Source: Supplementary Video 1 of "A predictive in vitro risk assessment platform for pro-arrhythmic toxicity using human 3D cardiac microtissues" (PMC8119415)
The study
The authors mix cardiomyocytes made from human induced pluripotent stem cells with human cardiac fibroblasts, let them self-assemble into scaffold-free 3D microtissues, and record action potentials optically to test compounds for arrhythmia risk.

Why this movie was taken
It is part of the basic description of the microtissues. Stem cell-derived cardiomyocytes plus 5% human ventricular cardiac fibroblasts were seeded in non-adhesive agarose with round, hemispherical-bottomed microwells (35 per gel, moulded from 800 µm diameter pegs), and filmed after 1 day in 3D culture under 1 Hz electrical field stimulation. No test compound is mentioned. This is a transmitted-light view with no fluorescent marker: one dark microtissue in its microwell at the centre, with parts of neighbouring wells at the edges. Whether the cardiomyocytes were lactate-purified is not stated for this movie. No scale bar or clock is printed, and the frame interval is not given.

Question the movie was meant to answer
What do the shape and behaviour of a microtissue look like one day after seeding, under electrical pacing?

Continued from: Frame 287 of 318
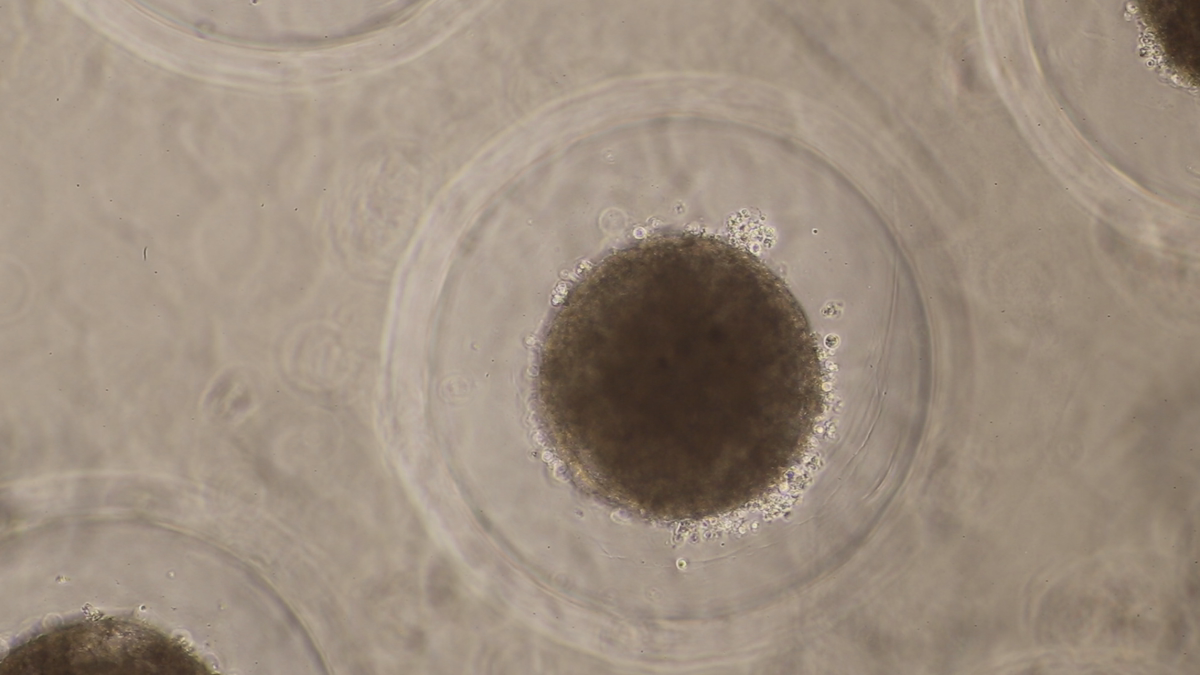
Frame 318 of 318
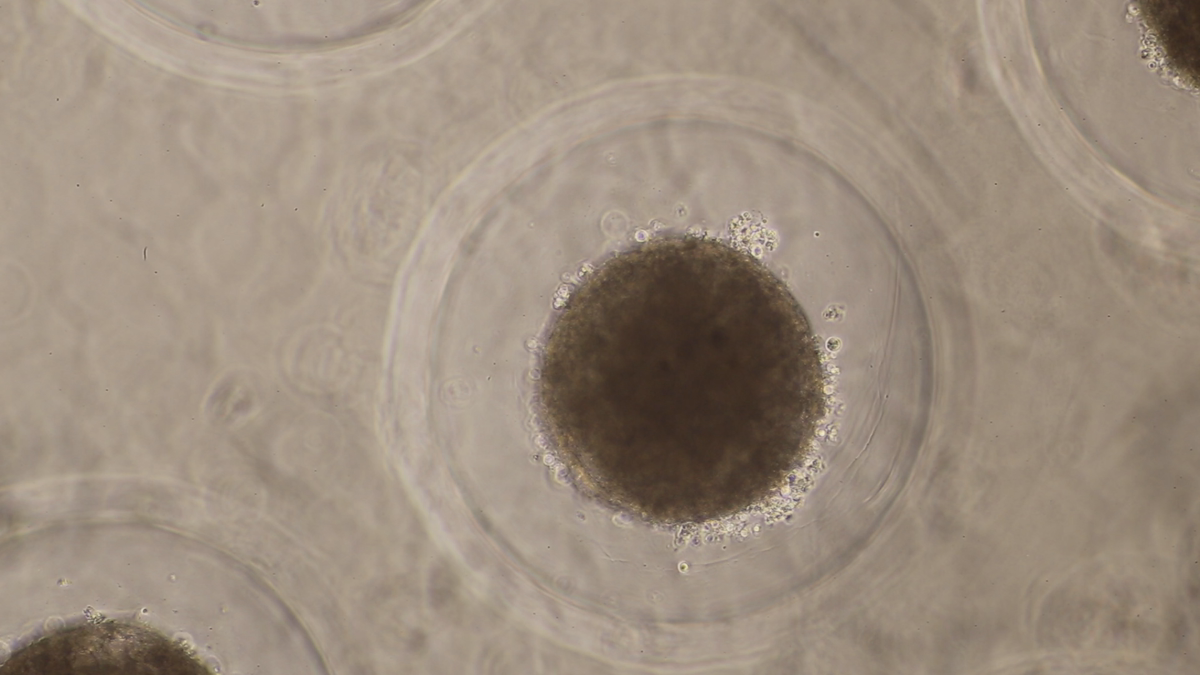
The microtissue completes another beat on schedule, with no skipped cycle in this final stretch. It rests through frame 297; by frame 303 the surface texture has changed across much of the ball and the cell-laden side sits outward with its attached cells. It is still only about half relaxed at frame 308, reaches rest by about frame 312 and stays quiet to the end. The onset again comes 30 frames after the last one. One-to-one capture of the 1 Hz field is therefore the best reading, supported by neighbouring microtissues that twitch in step without touching this one. Only a pacing change would fully exclude matching spontaneous beating.

After one day in 3D, then, these cells form a compact, round tissue whose cardiomyocytes already twitch in near unison and relax fully between beats. The deformation remains small and uneven, probably because myofibrils lack a common axis. The resting diameter is unchanged, and the final downward offset is shared with the wells.

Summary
Human stem cell-derived cardiomyocytes with 5% fibroblasts have bound together into one compact, nearly round ball. It is roughly 370–430 µm across if the well matches its 800 µm peg. The cardiomyocytes twitch every 30 frames. Eleven contractions occur, with onsets near frames 1, 31, 60, 90, 120, 150, 180, 210, 240, 270 and 300; the first is already under way as the movie opens. Each displacement lasts about eight frames at half height, or 0.27 s at an assumed 30 frames per second, and recovers fully within about twelve. It rises in about three frames and falls in four to five. In cardiac muscle generally, depolarisation raises calcium quickly and engages myosin, and slower calcium removal then lets it relax. During a beat the long axis grows and the short axis shrinks by less than 1% each. Resting diameter stays constant, and the drift is shared with the wells.

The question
One day after seeding, the microtissue is a single, dense, almost circular ball with a sharp edge and loose rounded cells along part of its rim (frames 23 and 318). It beats regularly with small, uneven deformations and returns to the same resting outline (frames 63, 241, 275 and 303). Shape in the viewing plane is answered clearly, though depth is unseen. Paced behaviour is answered well but not completely. No cycle is skipped, the spacing fits 1 Hz at 30 frames per second, and two neighbouring microtissues in separate wells twitch in step, starting only a frame or two earlier. A shared field stimulus explains that better than independent spontaneous beating. In the paper's Supplementary Video 2, unpaced microtissues are mostly silent over about 8 s while paced ones fire together. This movie itself has no clock, stimulus marker or unpaced period.

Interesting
First, the cell-laden flank moves outward by nearly 2% of the diameter at every beat while the lower flank with fewer cells moves inward and the lowest rim stays put. Stronger contraction on one flank may push out a weaker region, or the ball may lean about a point of contact with the well. I am confident of the repetition but unsure of the cause. Volumetric imaging with labelled sarcomeres and fibroblasts could separate these explanations.

Second, the rounded cells form a lopsided crescent that persists through the beats. They could be dead cells, excluded fibroblasts or late-joining cardiomyocytes, collected on one side by settling. The asymmetry is clear, the identity a guess. Viability dye, lineage markers and filming from seeding would test this.

Third, the visible twitch occupies only about a quarter of each cycle, with a flat top, and the visible edge of one neighbour relaxes a few frames sooner. This might reflect brief calcium transients that differ between microtissues, or small late movements may simply fall below detection. My confidence is low. Simultaneous voltage, calcium and high-speed motion recording across pacing rates, with and without SERCA inhibition, would show which.

